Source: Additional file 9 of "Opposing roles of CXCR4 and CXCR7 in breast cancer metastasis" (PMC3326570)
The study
The authors overexpress the CXCL12 receptors CXCR4, CXCR7 or both in the rat mammary adenocarcinoma line MTLn3, grow tumours from these cells in the mammary fat pad of SCID mice, and test chemotaxis, invasion, motility in the tumour, entry into blood and metastasis.

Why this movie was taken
It is the representative movie for cells overexpressing both receptors (MTLn3 CXCR4-CXCR7); companion movies show empty-vector, CXCR4-only and CXCR7-only tumours. The primary tumour (average volume about 1,300 mm3) was exposed by skin-flap surgery in an isoflurane-anaesthetised mouse and imaged by multiphoton microscopy (880 nm excitation). Green: GFP in the carcinoma cells. Purple: extracellular matrix (collagen) fibres by second harmonic generation. Unlabelled host cells appear as dark shadows. Single panel, 15 frames, one every 2 min. Z-series were taken in 5 µm steps; whether the movie shows one plane or a projection is not stated. Scale bar 10 µm.

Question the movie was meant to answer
Do carcinoma cells carrying both receptors move within the living primary tumour, and if so how many and where?

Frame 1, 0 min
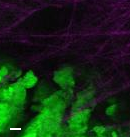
The margin of a living mammary tumour meets its collagen-rich stroma here. GFP-filled MTLn3 carcinoma cells are packed into cords so tightly that individual borders are hard to see, and the cords end in lobed tips against a meshwork of fibrillar collagen, reported by its second harmonic signal. Dark clefts between the cords and a large dark space among the fibres hold unlabelled material, possibly host cells such as macrophages, vessels, fat or fluid; one frame cannot say which.

In other work, CXCL12 acting on CXCR4 drives G-protein signalling, actin-based protrusion and chemotaxis, whereas CXCR7 mainly recruits arrestin and scavenges CXCL12, and it can also pair with CXCR4 and alter its signalling. Cells carrying both receptors could therefore move more or less than cells with CXCR4 alone. The movie tests whether they move at all, how many do, and whether they do so at the stromal edge or within the cords.

At the start, most carcinoma cells sit in cohesive masses. One bright cell, roughly 12 µm across, bulges from a cord's end into a cleft, joined by a narrower neck and tapering toward the stroma. It could be about to migrate, but shape alone does not show movement. A few small GFP-positive profiles look separate, though they may join cords out of plane.

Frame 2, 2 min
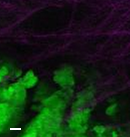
The carcinoma cells essentially hold their positions over these 2 minutes. The cords keep their outlines, the separate-looking GFP-positive profiles stay where they were, and the main collagen fibres barely shift, so the tissue is steady enough for any later displacement of a micron or two to be credible. In other work, the fastest carcinoma cells in mammary tumours travel a few µm per minute along collagen. A cell moving that way should already have shifted by several µm, and none in view has.

The bulging cell keeps its neck and its place in the cleft. Its stromal tip looks slightly more pointed and set off from its shoulder, which could be the start of an actin-driven protrusion, but the change is about a micron or less and a small focus shift could produce it. Whether the cell is held by its neighbours or simply not polarised to move, this interval cannot tell.

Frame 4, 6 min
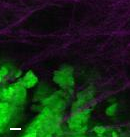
The carcinoma cells are still anchored in place 6 minutes in, with no cell visibly leaving a cord or travelling along collagen. The bulging cell keeps its neck, and its stromal tip has not advanced. The notch between tip and shoulder has instead filled in, leaving a blunter, diamond-like outline. This weakens the earlier idea that a protrusion was starting there: local cortical or membrane remodelling without net traction could explain it, as could a slightly different slice through the cell.

A collagen bundle now shows more clearly, running from the stroma between lobes of the cords on the side away from the bulging cell. Because the nearby cord changes in brightness at the same time, a small focus shift is likelier than new fibre deposition or cell retreat. Collagen therefore reaches between the tumour lobes, where it could serve as a migration track, but no cell is seen using it. Carrying both receptors has not made these cells visibly motile so far.

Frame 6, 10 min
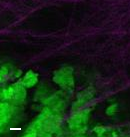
The bulging carcinoma cell is reshaping its edge without moving its body. By 8 min its shoulder carries a small spike, about 1.5 to 2 µm long, that points across the cleft toward the neighbouring cord, and the spike is still there at 10 min. A notch again separates this shoulder from the stromal tip. The spike is probably a short actin-driven protrusion, though it could also be a membrane fold or a retraction remnant.

Because it lasts through two frames, the spike is stronger evidence of an active edge than the change at 2 min. However, the collagen pattern shifts slightly too, so a change of focal plane could still contribute. The neck and cell body have not followed the spike, so there is no sign of productive traction. The neighbouring cords and the separate-looking cells also stay in place, so any activity remains local, at the tumour margin.

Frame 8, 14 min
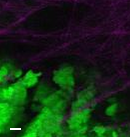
The bulging carcinoma cell is now extending a real protrusion. The spike on its shoulder lengthens slightly by 12 min and then faster, gaining about 3 µm in all to become a slender, GFP-filled arm about 4 to 5 µm long. Its tip is slightly thickened and curves toward the stroma. Steady growth in one direction, while the cell body and nearby cords keep their outlines, makes a focus shift or retraction remnant much less likely than at 10 min.

Actin polymerisation at the tip probably drives this, since growth of about 1 µm per minute fits a modest protrusion, though cytoplasmic pressure could contribute. In other work, CXCL12 and EGF can both trigger such protrusions in carcinoma cells, but neither is measured here.

The arm shows no clear hold on a collagen fibre, and the neck and body have not followed it. The cell is exploring the cleft without migrating, and no other cell visibly does the same.

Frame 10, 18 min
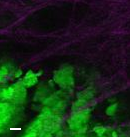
The bulging cell's arm grows for two more minutes and then stalls, while a second protrusion-like structure appears across the cleft. By 16 min the arm has gained up to about 2 µm more, roughly its earlier rate, through a thin, dimmer tip that bends toward the stroma. From 16 to 18 min it holds at about 7 µm. Actin assembly at the tip has probably slowed, or come into balance with retraction, without a firm adhesion, since neck and body stay put.

A small GFP-positive finger also emerges in the cleft, beside the neighbouring lobe: absent at 14 min, faint at 16 and brighter by 18, it is now about 5 µm long with a brighter tip. It seems continuous with the dimmer carcinoma mass behind it, so it is probably a protrusion from a deeper cell rising into view, though a focus shift or a GFP-filled fragment is possible. Nearby outlines barely change, which favours local movement. Activity may therefore no longer be limited to one cell, but both sites lie at the tumour margin and no cell body has yet travelled.

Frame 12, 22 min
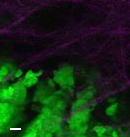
The bulging cell is holding its arm rather than extending it. The arm's tip stays within about a micron of its 18 min position and its length stays near 7 µm. Its base brightens only slightly, by less than a tenth, and by 22 min runs smoothly into the stromal end of the cell. A little more cytoplasm may have entered an arm first built by actin at its tip, but the change is too small to show that a stable pseudopod is forming. The neck and rear have not advanced, so the arm is still not pulling the body forward.

Across the cleft, the GFP-positive finger also persists. It loses its brighter tip by 20 min and becomes a broader, more even wedge, reaching about a micron farther toward the stroma and joined to the carcinoma mass behind it. This continuity makes a loose fragment less likely and favours a blunt protrusion. However, nearby cords also change texture slightly, so a focus shift may contribute. Both structures remain at the margin, and no cell has visibly migrated.

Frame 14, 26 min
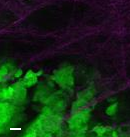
The neighbouring lobe now sends a projection across the cleft toward the bulging cell, and the gap between the two begins to close. By 24 min a pointed extension reaches about 4 µm out from the lobe, although nothing was there at 22. By 26 min a much fainter GFP-positive veil, about a third as bright as the arm, continues from it to the arm's outer part and walls off a dark pocket beneath. The projection appeared within 2 minutes while nearby outlines held, so it is more likely a true protrusion than slow focal drift. The veil could be a thin lamella from either cell, or an edge passing above or below the arm, so continuity of signal does not prove contact.

The bulging cell's arm keeps its length and its fill, with its tip within about a micron of the 22 min position. It is a stable structure that still does not pull the body along. The earlier finger dims, most at its stromal end, and shortens by perhaps 2 µm, consistent with retraction or sinking from focus, though the new projection partly overlaps it. The cells around the cleft thus seem to probe it by turns, and none has moved its body out of place.

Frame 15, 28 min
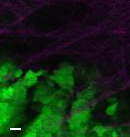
The bulging carcinoma cell extends its arm again without moving its body. A faint, broad tip spreads about 1 to 1.5 µm farther into the cleft, toward the opposite lobe, while the brighter part of the arm stays as it was. Renewed actin assembly at the tip probably drives this, although tilt through the focal plane could add to it.

The opposite lobe's pointed projection holds its reach, which favours a real protrusion over a flicker in focus, while the earlier finger fades further. The faint GFP signal between arm and projection also persists in this second frame, and is now stronger on the arm's side. The two cells may therefore be touching through thin processes, but overlap at different depths would look the same, and GFP in the cytoplasm cannot report a junction.

Over 28 minutes, carcinoma cells carrying both receptors visibly protrude at the tumour margin, but no cell body travels, either there or within the cords. Weak adhesion to matrix or strong attachment to neighbours could explain this. One field cannot give a motility rate or assign the behaviour to either receptor.

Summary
MTLn3 carcinoma cells carrying both receptors form cohesive cords whose lobed ends face fibrillar collagen at the tumour margin. Over 28 minutes the cords hold their places, while cells around one marginal cleft remodel their edges. One bulging cell raises a spike on its shoulder by 8 min and extends it at up to about 1 µm per minute into an arm about 5 µm long at 14 min and 7 µm at 16. The arm then holds its length and fill until its tip spreads faintly forward again at 28 min. Across the cleft, a finger appears from 16 min and later fades, and the neighbouring lobe sends out a projection of about 4 µm by 24 min. From 26 min, faint GFP signal spans the gap between this projection and the arm. Actin polymerization probably drives the arm. Migration also needs adhesion, traction and rear release; none clearly follows, so protrusion stays uncoupled from travel. Slow changes in the collagen pattern, and brightening of a deeper carcinoma mass, suggest gradual focal drift, making the fainter structures less certain.

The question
Partly. If movement means a cell body travelling, none clearly does in this field; the bulging cell's midpoint shifts by only about 1 µm, which drift could explain. If it includes protrusion, one carcinoma cell moves convincingly: its shoulder is smooth at 0 and 6 min and bears an arm at 14, 22 and 28 min. A similar intravital study of mammary tumours counted a cell as motile when it made a protrusion at least half a cell diameter long (PMC3496141); this arm passes that mark, about 6 µm, from around 16 min. Two further sites are probable: the finger at 22 min and the lobe's projection at 28 min, possibly from separate cells. All lie in a cleft at the tumour margin, next to stroma; cells within the cords show no clear movement, though their packed borders would hide small shifts. The companion empty-vector and CXCR7-only movies also show no travelling cell body, and neither shows a comparable arm, although a small separate GFP-positive profile in the empty-vector tumour changes shape. One field of each, without the CXCR4-only movie, gives no reliable motility rate and cannot show what either receptor contributes.

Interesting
1. The bulging cell's brightest GFP shifts from its flank toward its stromal end, beside the arm's base, between 0 and 28 min, and its underside draws in by about 1 µm. The cell may be polarising before migration. Confidence is low, because focal drift could mimic this. Longer volumetric imaging with an F-actin or myosin reporter would test it.

2. The arm and the opposite lobe's projection grow toward each other, and faint GFP signal joins them at 26 and 28 min, closing off a dark pocket of the cleft. The cells could be making contact, sensing a shared cue, or merely overlapping in a narrow space. Confidence is moderate for the continuous signal, low for contact or signalling. Differently labelled cells with a membrane or cadherin marker, a CXCL12 reporter and a CXCR4 blocker would separate these.

3. The arm persists for at least 14 min without advancing the body, although collagen lies nearby. Adhesion to matrix may be limiting, or neighbours may hold the cell. Persistence is fairly certain, the cause unknown. Adhesion reporters and laser cutting of the neck would distinguish these.

